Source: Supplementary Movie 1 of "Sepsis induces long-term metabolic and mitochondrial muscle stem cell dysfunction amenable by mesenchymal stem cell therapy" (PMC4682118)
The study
The authors induce sepsis in mice by caecal ligature and puncture, and examine muscle regeneration and its stem cells, the satellite cells, in the animal and in culture.

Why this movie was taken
It is the control of a set of four, which combine satellite cells from healthy or septic mice with serum from healthy or septic mice. Here both cells and serum are healthy. Satellite cells were sorted by FACS from Tg:Pax7nGFP mice (nuclear GFP marks Pax7-expressing cells and was used for sorting), plated overnight on Matrigel-coated glass, and filmed at 37 °C, 5% CO2 with a 10x objective. The movie is a single grey transmitted-light panel (bright-field/phase); no fluorescence is shown. The printed clock runs from 0 to 3900 min (65 h), about 20 min per frame if evenly spaced, although the methods state 30 min. Scale bar 50 µm.

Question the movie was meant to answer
How do satellite cells from a healthy mouse behave over time in healthy serum, in movement, division and shape?

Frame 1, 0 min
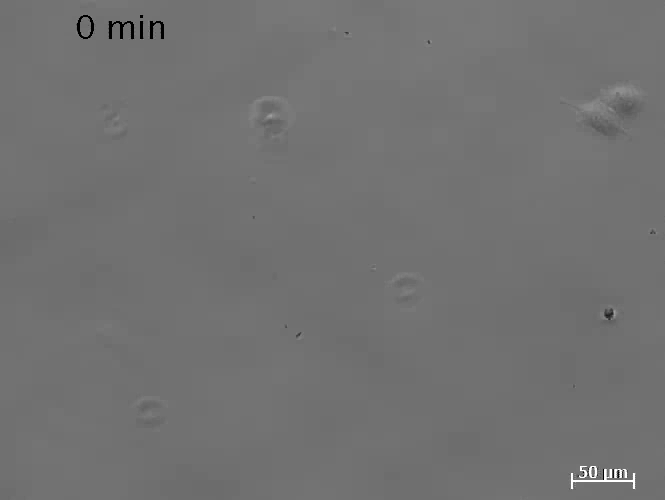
Satellite cells are the resident stem cells of skeletal muscle, normally quiescent between the muscle fibre and its basal lamina and marked by the transcription factor Pax7. Injury activates them: they enter the cell cycle, migrate, and yield myoblasts that fuse into fibres, while some return to quiescence. Isolation and sorting are themselves activating, and Matrigel supplies laminin-rich basement-membrane proteins that their integrins can grip. From other work, the first division after isolation is slow, often taking more than a day, and later ones are faster. This movie sets the healthy baseline, with neither cells nor serum exposed to sepsis, for how readily the cells move, divide and change shape.

After overnight plating, at least two cells have attached and begun to spread. They lie against each other, each roughly 30–40 µm across, and one is spindle-shaped with fine tapering processes at both ends, so adhesion and cytoskeletal polarisation are already under way. They could be sisters from an early division or cells that settled or met there; one frame cannot tell. The faint ring-like bodies elsewhere are out of focus, and may be loosely attached cells or merely material off the focal plane; only later movement or spreading would identify them as living cells. Density is very low, so contact and fusion should have little influence yet.

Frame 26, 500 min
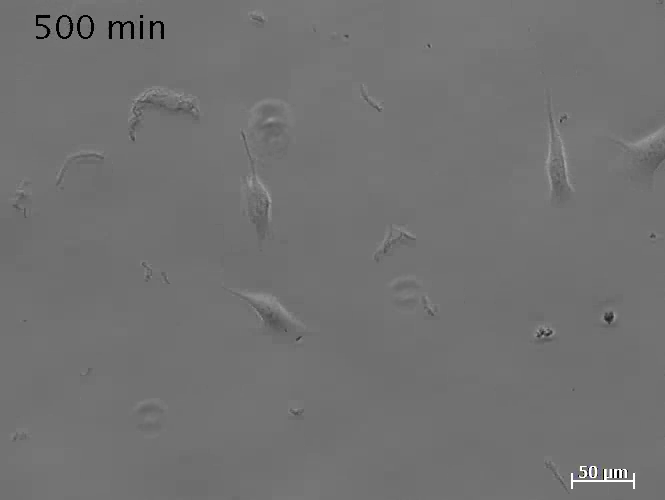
The healthy satellite cells have become strongly migratory, repeatedly reshaping and repolarising on the Matrigel. The original pair drew apart by 140 min, joined only by a thin thread, touched again by 180 min and was separate by 420 min, so their contact is reversible and neither fusion nor stable adhesion. One cell of a new left-hand pair then reversed: it had trailed a long thin process, but now has a broad front on that side and its tail on the other. Its body moved roughly 60 µm in the last 60 min, about 1 µm/min. Rac-driven actin protrusion at the front and Rho-myosin retraction at the rear probably underlie this.

That second pair was absent at 80 min and present at 100 min, two half-spread cells pressed side by side more than 100 µm from any edge of the field. Crawling is far too slow for that, so they must have settled from the medium, probably together and perhaps as sisters. The rise from two cells to four is therefore recruitment, not division seen here. The persistent ring-like bodies neither moved nor spread, so they are probably not active cells; the scattered granular fragments are probably debris.

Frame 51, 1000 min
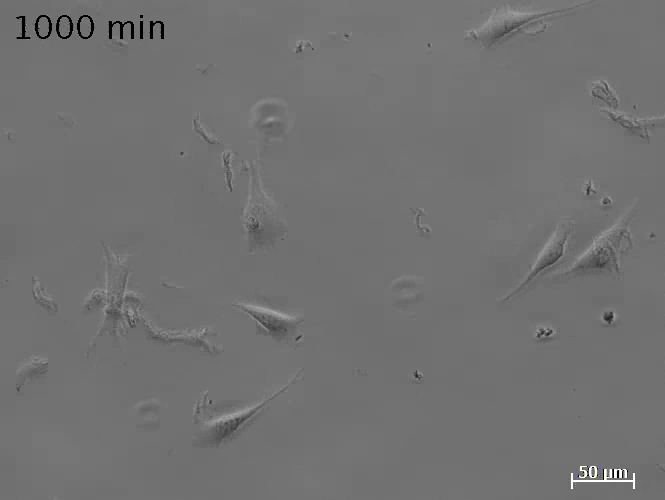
The healthy satellite cells are now proliferating as well as migrating: three cells divided in this interval, within about two hours of each other. The right-hand spindle was spread at 660 min, a sphere by 680, a pair by 720 and two touching, tapering daughters by 760. The lower left-hand cell rounded by 780 min while still tethered by its long process, was paired by 800 and was two separate cells by 820. The upper left-hand cell, broad at 800 min, was a sphere by 820, a pair by 840 and two spread cells by 880. Mitotic rounding, probably from loosened adhesions and rising cortical tension, followed by cytokinesis and rapid re-adhesion, explains each sequence; a dying, detaching cell would not leave an extra spread cell.

Seven spread cells are now visible instead of four, and these three divisions account for the whole rise. Re-adhesion was uneven: the right-hand sisters crawled apart, yet kept contracting to bright ovals until about 900 min without dividing again.

Migration continues at up to nearly 1 µm/min, with cells switching between fan-like and spindle shapes. No fusion is evident.

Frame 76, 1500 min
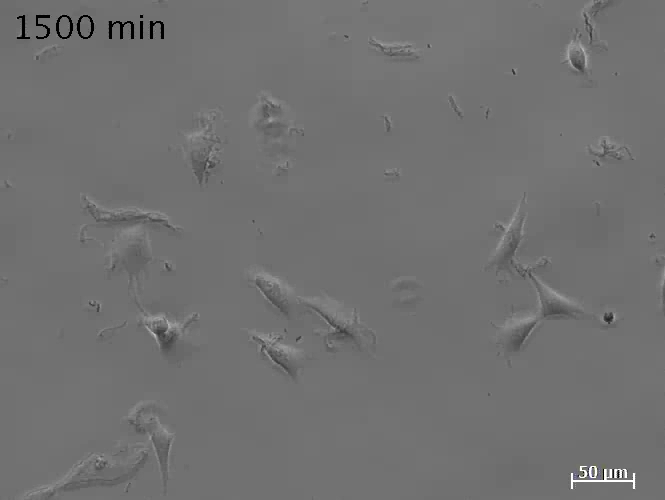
The healthy satellite cells have gone through a clustered round of division in which all seven took part. Up to about 1300 min they mainly crawled, one right-hand spindle covering about 75 µm in 80 min. A right-hand cell was a sphere by 1340 min and a pair by 1380; a cell at the upper edge, the four left-hand cells and finally that spindle followed, each rounding and emerging as two by 1500 min. Most of the field is now spread again, with about a dozen cells, since at least one daughter left at the right edge. This recovery argues against widespread death.

At this density the cells can be followed. The four left-hand cells were born between 800 and 840 min and divided between about 1400 and 1440, a cycle near 10 h; two right-hand sisters born near 720 min divided near 1400 and 1460, after 11–12 h. On cultured fibres, time-lapse found 10 h on average between the first and second observed divisions (PMC3157006). Close birth times and similar cycle lengths are enough to explain the clustering, though common activation may have set it up. In one central pair a round sister sat on its spread partner. The new cells already extend processes and touch, including sisters, with no evidence of fusion.

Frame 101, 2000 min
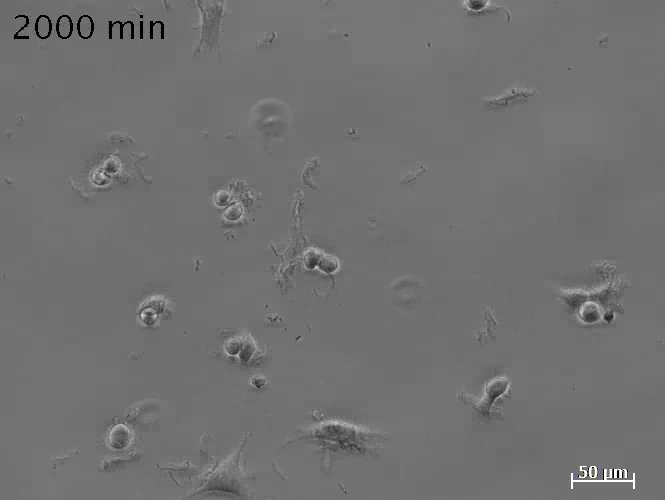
The healthy satellite cells have entered another clustered round of division, again roughly 10 h after the last. From 1500 to 1920 min about a dozen cells kept crawling and switching between fan and spindle shapes, touching and parting without clear fusion. Then, within 80 min, most rounded almost where they stood: five positions that each held one spread cell now hold a tight pair of spheres, consistent with cytokinesis. Another cell is a single, larger sphere, probably still in mitosis, and one on the right is partly rounded on a stalk, perhaps just entering or leaving division.

Doublets at 720–840, 1380–1460 and now 1980–2000 min strengthen the earlier cycle estimate and suggest that daughters inherit similar timing. A shared disturbance could also make cells round up, but would not readily explain so many pairs; respreading would confirm division. A few cells remain spread, so synchrony is incomplete. Brief contraction is not always mitosis: a cell near the upper edge rounded at 1840 min and again at 1920 min, respreading within 20 min each time, before becoming the sphere that has sat at that edge since 1980 min and may now be truly mitotic.

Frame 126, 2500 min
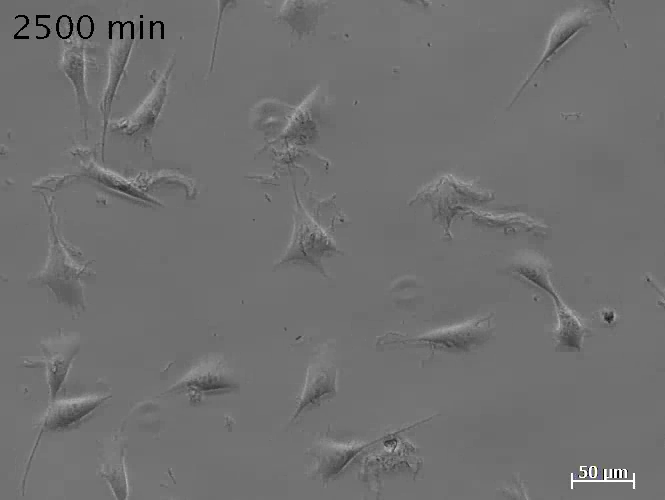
The healthy satellite cells have completed this division round and returned to migration. By 2080 min spread, tapered cells had replaced most of the tight pairs, confirming that the rounding was mainly mitotic. Stragglers followed: a lower-right doublet lasted until 2160 min, and an upper-left cell was a sphere by 2280 min, a pair at 2300–2320 and spreading by 2340. By 2420 min all clearly visible cells were spread. Roughly twenty cells now occupy the field, with some traffic across its edges, and no new round is evident yet. That fits a cycle of about 10 h, mostly spent spread and crawling.

The cells keep switching between fans, stars and spindles with long rear processes, probably as protrusion outpaces tail release. Contacts are more frequent at this density: several cells gathered at upper left, and two on the right meet end to end through a narrow neck. No shared cell body shows that any have fused.

One earlier point needs refining: some granular strands travel with cells, so they are probably matrix or cell remnants being dragged rather than passive debris.

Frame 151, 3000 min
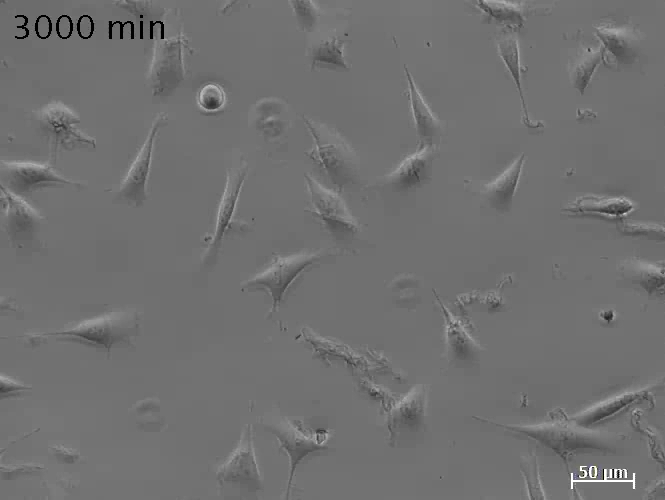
The healthy satellite cells have gone through another round of division on the same roughly 10 h rhythm, but less tightly synchronised. By 2580 min about seven positions held rounded cells, at least two of them tight sphere pairs consistent with cytokinesis. At 2660 min small, newly tapering cells had appeared while others were still round, including another doublet. Occasional rounded cells continued to appear through 2920 min, and one bright, compact cell remains now, probably in mitosis, though a poorly attached cell could look alike. Small differences in cycle length between relatives probably accumulate and blur the shared timing.

About thirty cells now occupy the field, up from roughly twenty. This falls short of doubling, perhaps because some cells left or did not divide. Nearly all are spread and crawling again as fans and spindles, so proliferation has not yet visibly given way to fusion, even where cells touch. Long strands kept changing shape and position beside moving cells, supporting the idea that cells drag loosened matrix or remnants.

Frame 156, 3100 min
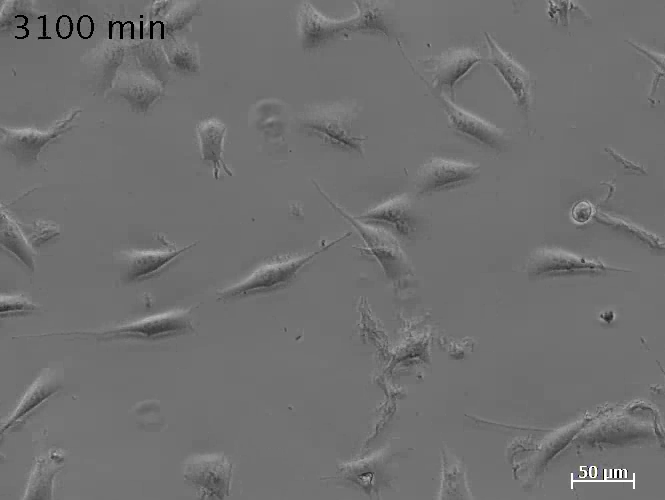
Late members of this division round are finishing, and the healthy satellite cells pass from mitosis back to migration in under two hours. The compact cell at 3000 min was indeed mitotic: by 3020 min it had become two spheres, by 3040 min one daughter was spreading, and by 3060 min both were tapered and joined by a narrow neck. That neck is probably the remaining cytokinetic bridge, pulled thin as the sisters crawled apart. By 3100 min the lower daughter is free, trailing short, forked processes. A second cell near the upper left rounded by 3020 min, was paired by 3040 min and had respread by 3080 min, adding to the cluster there.

On the right, a cell attached to a long strand shortened gradually into a sphere over about 100 min. It may be entering mitosis, but slow rounding without a visible pair could also mean detachment or death.

The other cells keep crawling and changing shape, with contacts but no clear fusion.

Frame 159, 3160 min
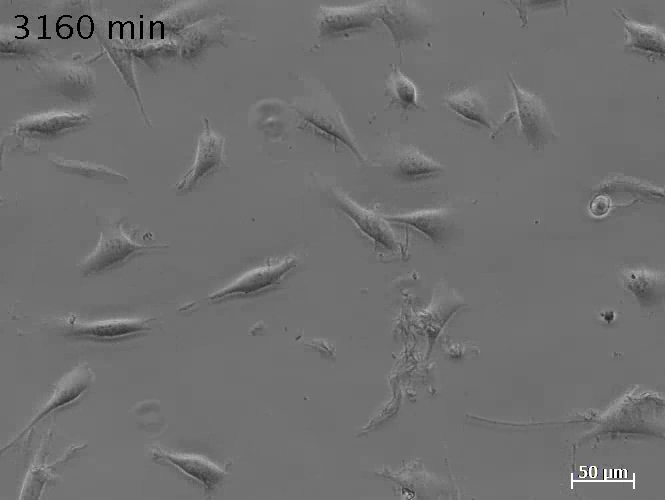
The healthy satellite cells are in a mainly migratory phase between division rounds, with no new doublet in these 60 min. Contacts still break without fusion: of two overlapping cells at lower right, one crawled out past the lower edge by 3160 min, while the other kept a long process whose far tip stayed put, probably still anchored. At upper right, an arched link between two cells broke by 3120 min; one then touched a third cell before shrinking into a small body with short spikes, which could be tail retraction or early rounding.

Movement comes in bursts. On the right, a spindle's body shifted about 50 µm toward its former tail between 3120 and 3140 min, near 2.5 µm/min, probably a rapid polarity reversal. From within the matrix-like clump, a cell extended a broad front.

The sphere on the strand has stayed single for 60 min, longer than recent divisions took, making ordinary mitosis less likely and poor attachment or death more plausible.

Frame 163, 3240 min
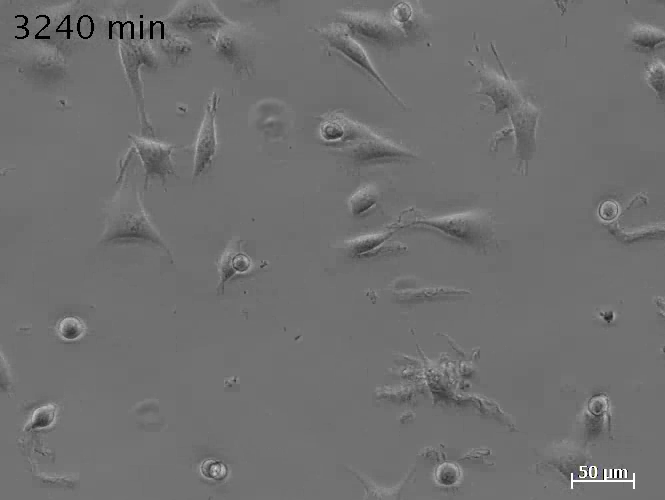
The healthy satellite cells have entered their next clustered division round, about 10 h after the last. Between 3160 and 3180 min several long, spread cells became spheres; the lower-right cell even lost its long, anchored process, so adhesions were released within 20 min. By 3200 min at least four positions held tight pairs, indicating cytokinesis about 20–40 min after rounding. The central pair had respread as two tapering cells by 3240 min, while other spread cells were rounding, so entry is staggered.

In some pairs one sister spread first while the other stayed round against or on top of it. Unequal access to Matrigel after division probably explains this; it does not show different fates.

The small spiked cell at upper right re-elongated, favouring tail retraction. The strand-associated sphere remains single, further weakening mitosis. Two upper-right cells now overlap closely, but fusion cannot be established. One thin strand crossed open ground without an obvious cell pulling it, so some remnants may simply drift.

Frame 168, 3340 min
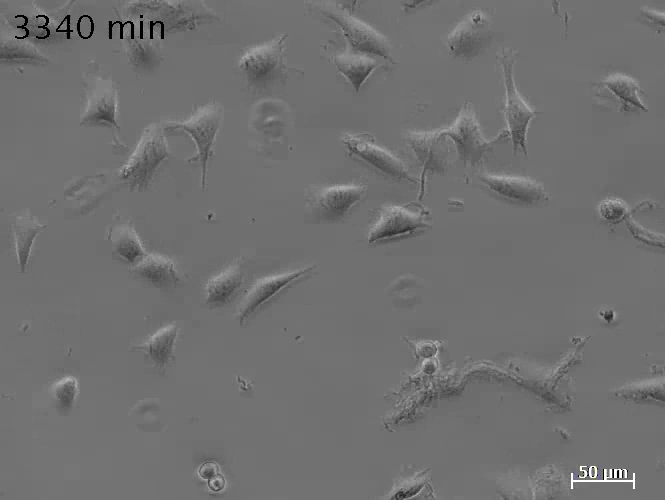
The healthy satellite cells are moving through cytokinesis and back to migration in this round. One left-hand cell, broad and triangular at 3260 min, was a sphere by 3280 min, a pair by 3300 min and two spread, touching daughters by 3340 min. Adhesion is therefore dismantled and rebuilt within about 80 min.

The sister that lingered round on its partner below centre had also spread by 3340 min, supporting delayed access to Matrigel rather than injury. Another pair near the lower edge is still round, so re-adhesion timing varies.

A cell within the matrix-like clump rounded by 3300 min and became two spheres by 3320 min, so clinging material does not prevent division. The clump's strands are now drawn into a long arch, perhaps by nearby cells.

The overlapping upper-right pair had separated by 3280 min, ruling out fusion there. The strand-associated sphere remains single and now looks granular, consistent with, but not proof of, degeneration.

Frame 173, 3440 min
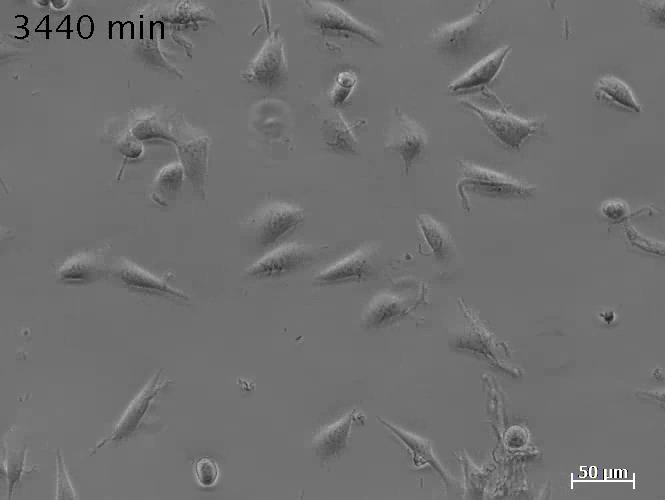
The healthy satellite cells are finishing this division round while new members still enter it, so the shared timing is now spread over several hours. A spread central cell was a sphere by 3360 min, a pair by 3380 min, and two separated, tapering daughters by 3420 min. A cell above it rounded by 3400 min and divided by 3420 min; one sister is now elongating while the other stays round on it, again suggesting unequal access to Matrigel. Another pair has just appeared at the upper edge.

The left-hand cluster has grown partly by division: one member rounded against a spindle by 3380 min and was paired by 3400–3420, giving four touching cells instead of three. That spindle seems to have settled there by 3360 min, where only a blurred, out-of-focus shape lay before, so cells may also join from above. None has clearly fused.

At least one daughter from the clump crawled free as a spindle, confirming that it could re-adhere and move. Another cell there is now round, possibly entering mitosis.

The pair near the lower edge behaves differently: since 3360 min only one compact oval has been visible. Stacked sisters, detachment of one, or failed cytokinesis are all possible. The strand-associated sphere is still unpaired.

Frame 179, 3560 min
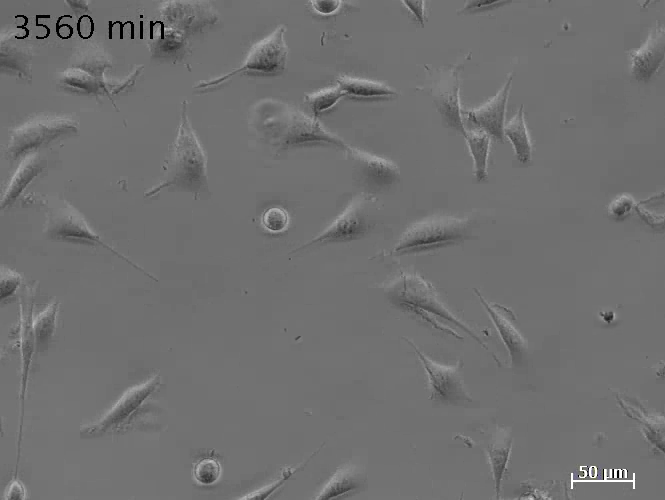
Healthy satellite cells are still trickling through this division round, and for a single cell the cycle of release, cleavage and re-adhesion can take only about 60 min. At upper right, a spindle was round by 3460 min, paired by 3480 and respread by 3500; its triangular neighbour, still spread at 3460, followed 20 min later. Their daughters now crowd together, overlapping without evident fusion. A central cell, and probably another at the upper edge, rounded in the last 20 min, so mitotic entry continues.

The sister left round on its partner spread by 3520 min, again favouring delayed access to Matrigel. The left-hand cluster dispersed, so its aggregation was not lasting: one cell crawled onto a neighbouring pair, and the group had parted by 3520.

The lower-edge cell has stayed compact for 200 min, making ordinary mitosis unlikely; arrest, poor adhesion or death are possible. The strand-associated sphere remains single. The round cell in the clump became two adjoining rounded bodies by 3460 min, probably a division, but clump and cells then largely left the field, so respreading was not seen.

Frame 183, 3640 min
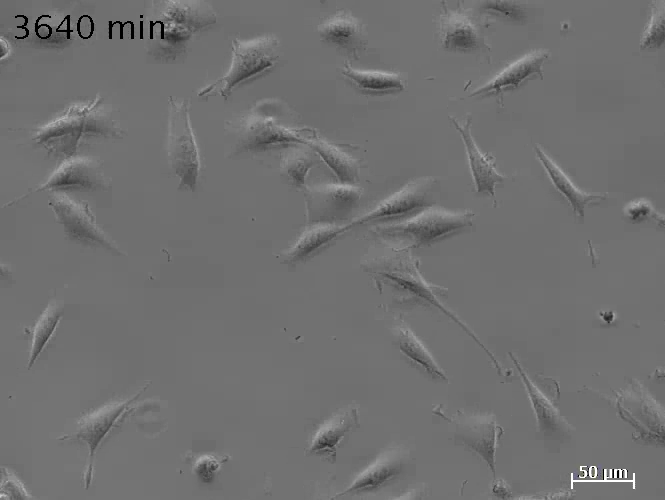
The healthy satellite cells are nearing the end of this division round and dispersing. The central cell was indeed mitotic: it was paired at 3580 min, its daughters were flattening but still joined at 3600, and by 3620 they had separated. By 3640 one lay end to end with a neighbouring spindle's tail, while its sister had moved toward the cells above. This alignment is contact, not evidence of fusion.

The crowded upper-right group had parted into separate cells by 3600 min, so even overlapping daughters do not adhere lastingly. At upper centre, one of two cells joined by a neck broke free by 3580 and crawled over a broad neighbour.

The upper-edge cell respread by 3620 min without a visible pair, so its division remains unproven. The lower-edge cell, compact for over 200 min, lost its smooth outline by 3600 and became small and lumpy. It is probably dying, perhaps after failed mitosis, though abortive respreading is possible. The strand-associated sphere remains single.

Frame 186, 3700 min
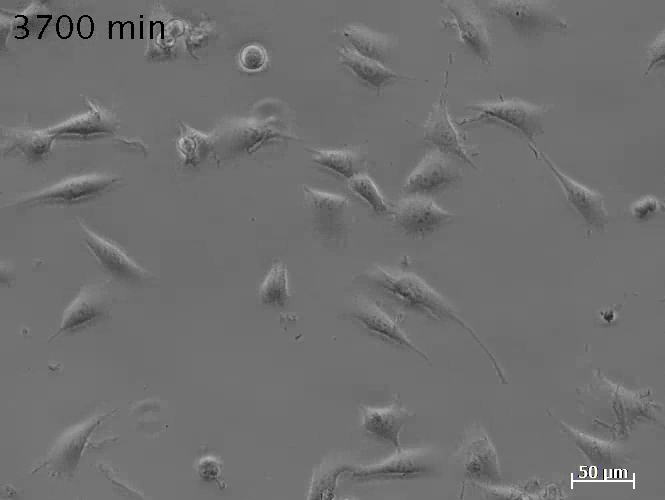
Healthy satellite cells are still entering mitosis, so the last note spoke too soon of the round ending: these may be stragglers or early members of the next round, due about 10 h after 3180 min. A left-hand spindle, spread at 3640 min, was a sphere by 3660 and a pair by 3680. By 3700 one sister was spreading with the other still round against it, again fitting unequal access to Matrigel. An upper-left cell also rounded and paired on this schedule, and its triangular neighbour became a single sphere by 3700, probably entering mitosis.

Shortening does not always mean division. The central daughter that lay end to end with a spindle let go by 3660 min, contracted to a teardrop and was re-flattening by 3700 without pairing. That rules out fusion there and suggests tail release and repolarisation.

At upper centre, a smaller cell squeezed between two neighbours, but all three remain distinct. The lower-edge and strand-associated cells stay compact and unpaired.

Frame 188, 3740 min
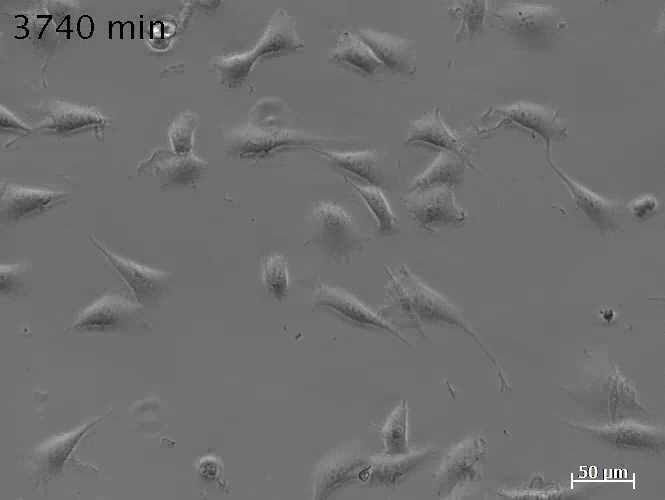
Healthy satellite cells are completing the latest divisions and going straight back to crawling. The upper-left sphere from 3700 min was indeed mitotic: it was two equal spheres by 3720 and two flattened daughters joined by a narrow neck by 3740. Re-adhesion therefore took about 20 min, probably as integrins re-engaged Matrigel while the daughters pulled in opposite directions on a remaining cytokinetic bridge. In the pair just below, the sister that had stayed round has now elongated against its broad partner, again fitting delayed access to Matrigel. The pair that formed by 3680 min at the upper-left edge, partly hidden by the clock, is slower: its bodies are still rounded after 60 min.

No new mitotic rounding is clear, so these look more like stragglers than the start of a full round. Migration continues: a left-hand spindle moved roughly 30 µm toward the left edge in 40 min. At upper centre, the smaller cell drew apart from its companion below but is still linked by a fine tail to its broad neighbour, while the upper-right pair touches tip to tip; neither shows fusion. The lower-edge and right-hand compact cells remain unchanged, consistent with arrest or death.

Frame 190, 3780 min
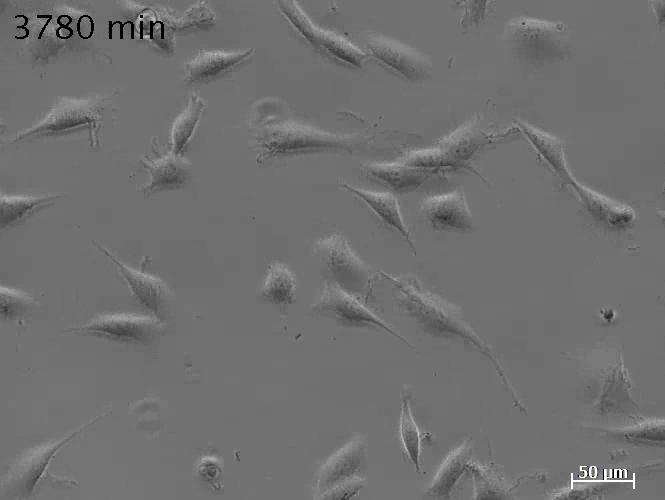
The healthy satellite cells are mostly crawling between division rounds, and recent sisters are parting. The upper-left daughters still shared a neck at 3740 min; by 3760 one had stretched to meet a neighbouring pair while still joined to its sister, and by 3780 the other was a free spindle. The remaining bridge therefore broke within about 60 min of cleavage, probably under opposing traction. The sister that moved away now seems aligned end to end with a new neighbour, with no sign of fusion.

At upper centre, the smaller cell freed its tail from its broad neighbour and moved about 35 µm to join the upper-right group, which changed partners as another member drew away.

The right-hand compact cell, probably the former strand-associated sphere, did change: a migrating spindle reached it by 3760 min, and it now sits at that cell's tip, shifted about 15 µm. It was probably pulled by adhesion; engulfment is possible but unproven.

The rounded bodies at the upper-left edge, probably the sisters paired since 3680 min, were still stacked at 3760 min and give way to tapering shapes only now, so their re-adhesion took about 100 min; the clock hides whether a neighbour also rounded. No other mitotic rounding is evident.

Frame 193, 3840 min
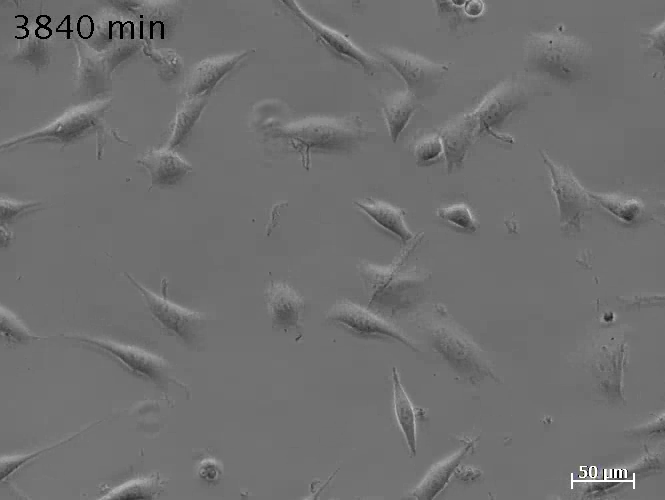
The healthy satellite cells are dividing again, about 10 h after the 3180 min round began, so this may be the start of the next round, though two cells are too few to establish it. A broad cell below the upper-right group became a sphere by 3800 min and a pair by 3820. By 3840 one sister was an oval against a neighbour's flank while the other, about 55 µm away, was already tapering. At the upper edge, another cell was round by 3820 and apparently paired by 3840.

A member of the upper-right group also contracted by 3800, but respread about 40 µm away by 3840 without pairing. That fits rapid detachment and repolarisation rather than mitosis.

The long central cell pulled in its tail and flattened, while the granular strand lying along it swung onto neighbouring cells, supporting an external remnant. At left, three cells now line up end to end with separate bodies, so contact but not fusion is evident. The right-hand round body still sits at its neighbour's end, and engulfment remains unresolved; the lower-edge compact cell is unchanged.

